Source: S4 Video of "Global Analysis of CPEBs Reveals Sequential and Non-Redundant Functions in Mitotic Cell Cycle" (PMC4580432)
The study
CPEB1 to CPEB4 are RNA-binding proteins that control poly(A) tail length and translation of mRNAs carrying a CPE sequence. The authors deplete each of the four in turn in cultured human HEK-293 cells and test what this does to the cell cycle.

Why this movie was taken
It belongs to a set of five (control and one per CPEB knock-down) following chromosomes in living cells. These cells carry an IPTG-inducible shRNA against CPEB3, switched on (shRNA+). Two days after induction they were transfected with a plasmid for fluorescent histone H2B, which marks chromatin, and filmed from one day later. The frames are a single greyscale panel of the H2B signal. The caption calls it H2B-GFP, but the text and methods describe a red H2B fusion (mKate2-H2B). Images were acquired every 10 min; no clock or scale bar is visible in the two frames seen, and the scale is not stated.

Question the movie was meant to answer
When CPEB3 is depleted, do cells enter and go through mitosis, how are their chromosomes organised, and how long does each stage last?

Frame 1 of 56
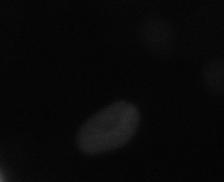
The central HEK-293 cell is in interphase, with its chromatin decondensed inside an intact nucleus: H2B fills a smooth oval evenly, with no threads or compact bodies, and a slightly dimmer interior patch is probably a nucleolus, which holds little chromatin. H2B is a core histone built into nucleosomes, so its signal follows the DNA; spindle, envelope and cell membrane are unlabelled and must be inferred. Neighbouring nuclei are much fainter, and one object at the field edge is brighter, probably because transient transfection gives each cell a different plasmid dose, though focus or compaction could contribute.

In a normal division, chromatin condenses in prophase, the envelope breaks down, chromosomes align on a metaphase plate, and sister chromatids separate once every kinetochore is attached and the APC/C becomes active. Many regulators of these steps must be made at the right time. In other systems, notably frog oocytes, CPEB proteins time that supply by controlling poly(A) tails and translation of CPE-bearing mRNAs.

Here the shRNA against CPEB3 has been on for about three days. The movie asks whether such a cell can enter mitosis, align and separate its chromosomes, and how long it takes. H2B alone cannot distinguish G1, S and G2, so how close this cell is to division remains unknown.

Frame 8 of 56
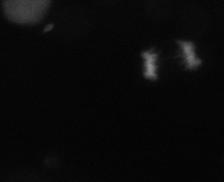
The CPEB3-shRNA cell has entered mitosis, aligned its chromosomes and separated them, so in this cell the depletion achieved does not block these steps. Its nucleus was rounder at frame 3 and smaller, brighter and slightly coarser at frame 4, still with a smooth outline, which fits early chromatin compaction inside an intact envelope. By frame 5 the chromatin was a ragged, condensed mass, as in prometaphase, so the envelope had presumably broken down. One frame later kinetochores and spindle, both unlabelled, had gathered the chromosomes into a compact plate, which persisted at frame 7. Two well-separated plates now mark anaphase, implying that the spindle checkpoint was satisfied and APC/C activation let separase cut cohesin. Each set carries close to half of the plate's H2B signal, as equal segregation predicts.

If each frame is one 10 min acquisition, envelope breakdown to anaphase onset took roughly 20 to 40 min, without an obvious metaphase arrest. Faint wisps between the sets are probably trailing chromosome arms; a fine bridge cannot be excluded. The small H2B-positive body near a bright neighbouring nucleus was already in view at frame 4, before envelope breakdown, so this division did not produce it.

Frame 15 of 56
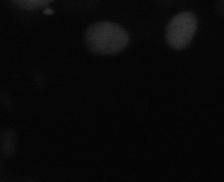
The daughter cells have completed mitotic exit and rebuilt two interphase nuclei, so CPEB3 depletion did not stop this cell finishing chromosome segregation. By frame 9 both sets were losing their ragged edges, and one curved with its hollow facing away from its sister, as telophase chromosomes often do around a spindle pole. One frame later both were larger and dimmer, one smooth and the other still lobed; both were smooth by frame 11. Falling Cdk1 activity and phosphatase action probably drove this decondensation, and new envelopes and nuclear import would let the nuclei swell. Each set's total H2B signal stayed about the same through frame 10, so spreading over more area, not bleaching, explains the dimming.

Anaphase to smooth nuclei took about 20 to 30 min at the stated interval. A faint thread still reached from one set toward the other at frame 9, was a short spur at frame 10 and was gone a frame later. It could be trailing arms or a fine bridge that resolved; no lasting bridge or visible micronucleus remained. One nucleus briefly stretched into a teardrop, then rounded up, probably as its cell respread. The nuclei's wide separation suggests cytokinesis, but the unlabelled membrane cannot confirm it.

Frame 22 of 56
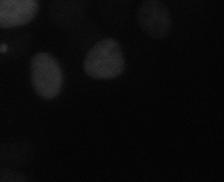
The two daughters remain in interphase, probably early G1 judging from their recent division, with evenly spread H2B and smooth outlines. About 140 min after anaphase at the stated interval, neither has recondensed its chromatin, fragmented or visibly shed a micronucleus. This CPEB3-depleted cell therefore produced daughters that have stayed intact so far, though H2B cannot show whether they are progressing through G1 or have paused.

The daughter nuclei end closer to each other than at the start, while changing between oval and blunt triangular shapes from one frame to the next. Both shift toward the bright neighbour, but a far, faint nucleus and the small H2B-positive body move nearly as far the same way, so drift of the field or of the whole sheet accounts for much of the travel. The bright neighbour moves much less, so cells also slide relative to one another. The cells are probably respreading, with actomyosin and microtubule forces pulling on soft nuclei through the cytoskeleton.

The small H2B-positive body has moved away from the bright neighbouring nucleus, which weakens the idea that it is that cell's micronucleus. It now lies at the rim of a dim, out-of-focus nucleus, so it may belong to that cell or be a fragment of a dead one.

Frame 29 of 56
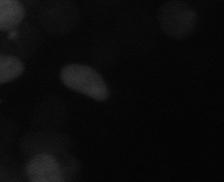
The two daughters are still in interphase about 210 min after anaphase at the stated interval, and they now move independently. Their nuclei drew together until they almost touched at frame 27, then parted in opposite directions, one toward the field edge, which whole-field drift cannot explain. This strengthens the case that cytokinesis gave two separate cells, though the membranes remain unseen.

The inner daughter's nucleus stretched into a long wedge tapering toward its sister at frame 28, and one frame later tapered away from it. Its H2B stayed even, so this looks like deformation, not condensation. Actomyosin and microtubule forces, acting through nucleus–cytoskeleton links, probably pull or squeeze it as the cell crawls.

The small H2B-positive body overlapped the outer daughter at frame 25 but was clear of it by frame 27, so it is probably not a micronucleus of this cell. It now lies beside the bright neighbour again, leaving its origin unresolved.

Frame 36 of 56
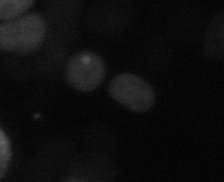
The two daughters remain in interphase about 280 min after anaphase at the stated interval, with even H2B and no recondensation. So far, this CPEB3-depleted division has left no visible chromatin damage in either daughter. The outer daughter's nucleus, a long oval at frame 34, became nearly circular by frame 36 while keeping diffuse chromatin. That suggests the flattening forces on it relaxed, probably as the cell contracted or turned, rather than prophase beginning.

The outer daughter also closed most of the gap to its sister. Several nuclei shifted the same way, so field drift contributes, but the outer daughter moved farther, implying that it also crawled.

The bright spot on its nucleus is the small H2B-positive body, which touched the nuclear edge at frame 35 and overlapped it one frame later; it is not newly condensed chromatin. In those two frames the body moved the same way as this daughter and the bright neighbour but farther than either, crossing a hazy, out-of-focus cell on the way, so its nearness to the daughter does not show which cell holds it. It was in view before the tracked cell's envelope broke down, so it is not a micronucleus made by that division.

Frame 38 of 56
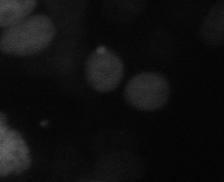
Both daughters remain in interphase about 300 min after anaphase at the stated interval, with H2B still even, so there is no sign of a second mitosis. The inner daughter's nucleus relaxed from a slanted oval to nearly round, while the outer one lengthened slightly; cytoskeletal forces probably reshaped both.

The small H2B-positive body moved from over the outer daughter's nucleus to its rim, where it now protrudes. Since it was seen outside before overlapping, it probably lies above or below the nucleus and shifted as the nucleus turned or the cytoplasm flowed. It resembles a nuclear bud, but that sequence argues against budding. A second, smaller speck lies apart, near a very bright nucleus that has just come into view at the opposite field edge. The two have been visible together repeatedly since about frame 17, so they are separate objects, and the body followed in the earlier frames is the one now at the daughter's rim.

The daughters and the earlier bright neighbour moved the same way, whereas the far faint nucleus did not, which suggests cell movement beyond simple field drift.

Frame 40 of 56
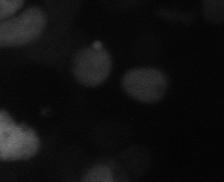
Both daughters are still in interphase about 320 min after anaphase at the stated interval, with H2B even and no recondensation, so the early interphase state persists in this CPEB3-depleted pair. A very dim neighbour beside the far faint nucleus may instead be in mitosis: its H2B, only a diffuse haze at frame 39, is now a thin, ragged bar about as long as the tracked cell's metaphase plate. It is faint and out of focus, so a plate seen side-on is only a probable reading.

The daughter nuclei keep being reshaped: the inner one flattened to a broad oval and then became blunt-cornered, while the outer one narrowed toward the small H2B-positive body before rounding again. Reversals this fast, without chromatin texture, fit pushing and pulling by the cytoskeleton. The small body now sits almost wholly outside the nuclear outline, so the nucleus probably rotated or the body slid past it. This favours a separate particle, though a thin link to the nucleus cannot be excluded.

Nearly all nuclei share one direction of shift, including the far faint one, so field drift contributes. The very bright edge nucleus also moved inward while the outer daughter moved away from its sister, which suggests independent crawling. The second speck faded, probably by leaving focus.

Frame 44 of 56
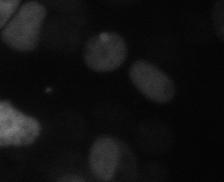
Both daughters are still in interphase about 360 min after anaphase at the stated interval, with no chromosome condensation. The dim neighbour's H2B bar shortened by frame 41 to a little over half its length, with less than half its signal, then spread into a faint, roundish patch by frame 43. That sequence fits one chromosome set leaving a plate and decondensing, but its sister was not seen, and loss of focus could imitate it.

The outer daughter's nucleus narrowed to a slanted oval by frame 42, then became almost circular. Its faint dim centre is probably a nucleolus, made clearer by focus or flattening. The inner nucleus rounded first, then stretched into a smooth ellipse pointing toward its sister. Such opposite, reversible changes again suggest that each cell's own cytoskeleton loads its nucleus. The distance between the nuclear centres hardly changed overall; the inner nucleus's stretch narrowed the gap between their edges. Most nuclei shared one shift, but the inner daughter lagged, so drift alone does not explain the motion.

The small H2B-positive body stood just beyond the outer nucleus at frame 42, then overlapped it again by frame 44 as the nucleus spread beneath or above it. This supports a separate particle, probably debris, though a micronucleus of another cell remains possible. The second speck reappeared and brightened and dimmed between frames, fitting movement through focus.

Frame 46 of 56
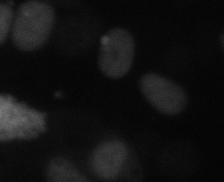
Both daughters remain in interphase about 380 min after anaphase at the stated interval. Their H2B is still even, so this CPEB3-depleted pair shows no renewed condensation or fragmentation. The outer daughter's nucleus changed within one frame from nearly circular to an upright oval and held that shape, while its dim centre, probably a nucleolus, persisted. The inner daughter kept its smooth ellipse but moved farther from its sister. Most nuclei shared a sideways shift, so drift contributes, but the widening gap points to continued crawling, and cytoskeletal loading probably elongated the outer nucleus.

The small H2B-positive body lay well inside the outer nucleus's outline at frame 45, then at its side rim one frame later. It stayed nearly in place while the nucleus shifted past it, which further favours a particle above or below the nucleus over a fixed bud; debris or a micronucleus both remain possible. The bright neighbour's nucleus tapered more sharply without condensing.

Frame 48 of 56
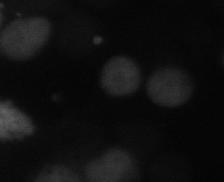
Both daughters remain in interphase about 400 min after anaphase at the stated interval, their H2B still diffuse, so their nuclear rounding is not accompanied by visible prophase condensation. The outer nucleus shortened from an upright oval to a circle, while the inner one relaxed from a slanted ellipse to nearly round, probably because cytoskeletal stretching eased in both cells. The outer daughter also moved toward its sister. Several neighbours shifted partly the same way, but the inner daughter moved slightly the opposite way, so drift alone cannot explain the approach.

The outer nucleus left the small H2B-positive body behind: a clear gap opened by frame 47 and remained a frame later. The body kept its compact shape and no tether is visible, which strongly disfavours a fixed bud. It now lies at the rim of a dim, out-of-focus nucleus on its other side, so it may be a particle or micronucleus of that cell; loose debris is the alternative. A fainter speck likewise left the outline of another neighbour's nucleus, showing that overlap alone does not establish nuclear origin.

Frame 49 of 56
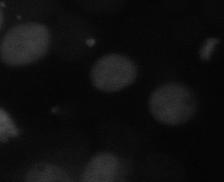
A second, neighbouring cell at the field edge now appears to be in mitosis: its H2B is packed into a short, ragged bar, much narrower than an interphase nucleus and brighter than the daughters. The bar is only about 60% as long as the tracked cell's metaphase plate and nearer the length of one of its anaphase sets, so it is probably a single late-anaphase or telophase set whose sister lies out of view. A small metaphase plate seen side-on cannot be excluded from one frame; a dying cell's condensed chromatin is less likely given the bar shape. One frame earlier only a faint signal lay at the edge, so its entry into mitosis was not seen. If it is mitotic, CPEB3 depletion is not preventing division in this second cell either, assuming that it carries the knock-down.

The tracked daughters remain in interphase about 410 min after anaphase at the stated interval, with diffuse H2B. They moved apart, one back toward the small body and the other away, which shared drift cannot explain. The former nucleus widened to an oval, probably as its cell respread.

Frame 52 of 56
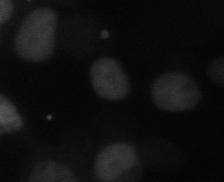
The dividing cell at the field edge has left mitosis and rebuilt an interphase-like nucleus. Its ragged H2B bar became smoother and dimmer by frame 50, then a small, round, diffuse nucleus by frame 51, which persisted a frame later, partly cut by the field edge. The total H2B signal stayed nearly constant from bar to round nucleus, so the same chromosome set decondensed whole and did not split again. This confirms a late-anaphase or telophase set whose sister lay out of view. Cdk1 inactivation and envelope re-formation probably drove the decondensation. The roughly 20 min it took resembles the first division's exit, and the matching signal makes a different nucleus drifting in unlikely. The new nucleus shifted farther than its neighbours, probably as its cell respread.

The tracked daughters remain in interphase about 440 min after anaphase at the stated interval. Their nuclei changed shape without condensing, again suggesting cytoskeletal loading. The small H2B-positive body stays clear of the nearest nucleus, further disfavouring a bud.

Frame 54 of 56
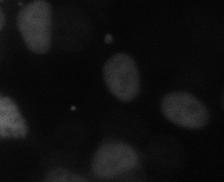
All nuclei fully in view, including the tracked daughters, remain in interphase about 460 min after the first anaphase at the stated interval. None shows chromosome condensation or fragmentation, so this CPEB3-depleted pair still shows no second mitosis. The newly rebuilt nucleus of the second dividing cell slid out at the field edge, so its later fate cannot be followed.

The nucleus nearest the small H2B-positive body tapered to a blunt point at frame 53, then recovered a smooth oval. Its sister toward the edge changed from a broad, rounded outline to a slanted ellipse, keeping a dimmer patch that is probably a nucleolus. With chromatin diffuse throughout, crawling and cytoskeletal loading explain these changes better than prophase.

The cells moved in different directions, so drift cannot account for it all. The second speck travelled farther than any nucleus that stayed in view, away from the very bright edge nucleus, which suggests loose debris or a particle carried by an unlabelled cell rather than that neighbour's micronucleus. The small body's gap to its nearest nucleus narrowed but stayed open, without a visible tether.

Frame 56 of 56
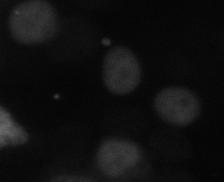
Both tracked daughters end the movie in interphase, about 480 min after anaphase at the stated interval, with diffuse H2B and no second mitosis. The daughter toward the edge drew its nucleus into a teardrop at frame 55, then let it round up one frame later around a clearer dim patch, probably a nucleolus. The larger neighbour beyond the small H2B-positive body also went from a tapered oval to a broad, dimmer disc. Rounding without condensation fits cell spreading and eased cytoskeletal tension better than prophase, though focus may contribute to the dimming.

The small body nearly touched its closest nucleus as that nucleus moved toward it, but stayed distinct. It predates the tracked division, so debris or a micronucleus of another, dimmer cell fits better than damage from that division.

In the one division followed throughout, chromosomes aligned, separated equally and decondensed without lasting damage, arguing against an absolute need for CPEB3 in mitosis. Envelope breakdown to anaphase took 20 to 40 min, no longer than the 40 to 60 min of the dividing cell in the study's control movie, if both were filmed at 10 min. Residual CPEB3, redundancy with other CPEBs, or subtler timing changes cannot be excluded from single cells without depletion measurements.

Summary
H2B sits in nucleosomes, so its signal follows the chromatin through the cell cycle; spindle, envelope and cell membrane are unlabelled. At the stated 10 min interval, the tracked HEK-293 cell had an intact nucleus at 0–30 min (frames 1–4), shrinking and slightly coarser by frame 4 as compaction probably began. Its chromatin was condensed and ragged by 40 min (frame 5), formed a metaphase plate at 50–60 min (frames 6–7), and was in anaphase at 70 min (frame 8), with close to half the H2B in each set. This order implies kinetochore attachment, checkpoint release and cohesin cleavage. Both sets decondensed and were smooth by 90–100 min (frames 10–11), probably as Cdk1 activity fell and envelopes re-formed.

The two daughters stayed in interphase until the end at 550 min (frame 56), with diffuse H2B and no lasting bridge or fragmentation. Their nuclei repeatedly lengthened and rounded while the cells moved partly independently, probably under cytoskeletal forces. A second chromosome set at the field edge was condensed at 480 min (frame 49) and interphase-like by 500 min (frame 51) with its total H2B signal conserved, as in mitotic exit. A very dim, out-of-focus neighbour showed a plate-like bar at 390 min (frame 40) that shortened and then spread, possibly a third division.

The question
The movie answers partly. A cell carrying the CPEB3 shRNA entered mitosis, aligned its chromosomes and separated them (frames 4–11). Envelope breakdown to anaphase took 20–40 min, the plate lasted 10–30 min, and anaphase to smooth nuclei took about 20–30 min, without obvious arrest. In the study's control movie, one dividing cell took 40–60 min from envelope breakdown to anaphase if filmed at the same interval, so the depleted cell was not slower. Frames 49–51 show another mitotic exit, but not its entry. CPEB3 therefore does not appear strictly required for mitosis at the depletion reached here. One complete division per condition cannot show how often cells enter mitosis or reveal modest timing changes, and 10 min sampling blurs short stages. Many cells and the depletion level in this cell are also needed.

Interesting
1. A compact H2B-positive body came to lie on one daughter. It overlapped the nucleus at frame 36, sat at its rim at frame 40 and was clearly apart at frame 49. It was already in view at frame 4, before envelope breakdown, so the tracked division did not make it. At frames 19–22 and 47–50 it lay at the rim of a dim, out-of-focus nucleus, so it could be a micronucleus of another cell; debris is the alternative. I am fairly sure it is not a bud of the daughter, but unsure of its origin. DNA, lamin and membrane labels with z-stacks, plus counts in controls, would test this.

2. The daughters' nuclei reshaped within 10 min while chromatin stayed diffuse. The control movie's daughter nuclei reshape in a similar way, so this is probably usual for these cells and not an effect of CPEB3 loss. Soft nuclei loaded by actomyosin or microtubules is likely, though rotation and focus could contribute. Labelling actin and inhibiting myosin II or microtubules would test it.

3. The inner daughter's nucleus covered roughly 20% more area at frames 48–56 than at frames 15–26, and its total H2B signal rose by about 15%, so it grew without dimming. It may be growing in G1 with continued H2B synthesis; flattening and focus could contribute to the area and signal. Confidence is moderate to low. Three-dimensional volume and a FUCCI reporter would distinguish them.

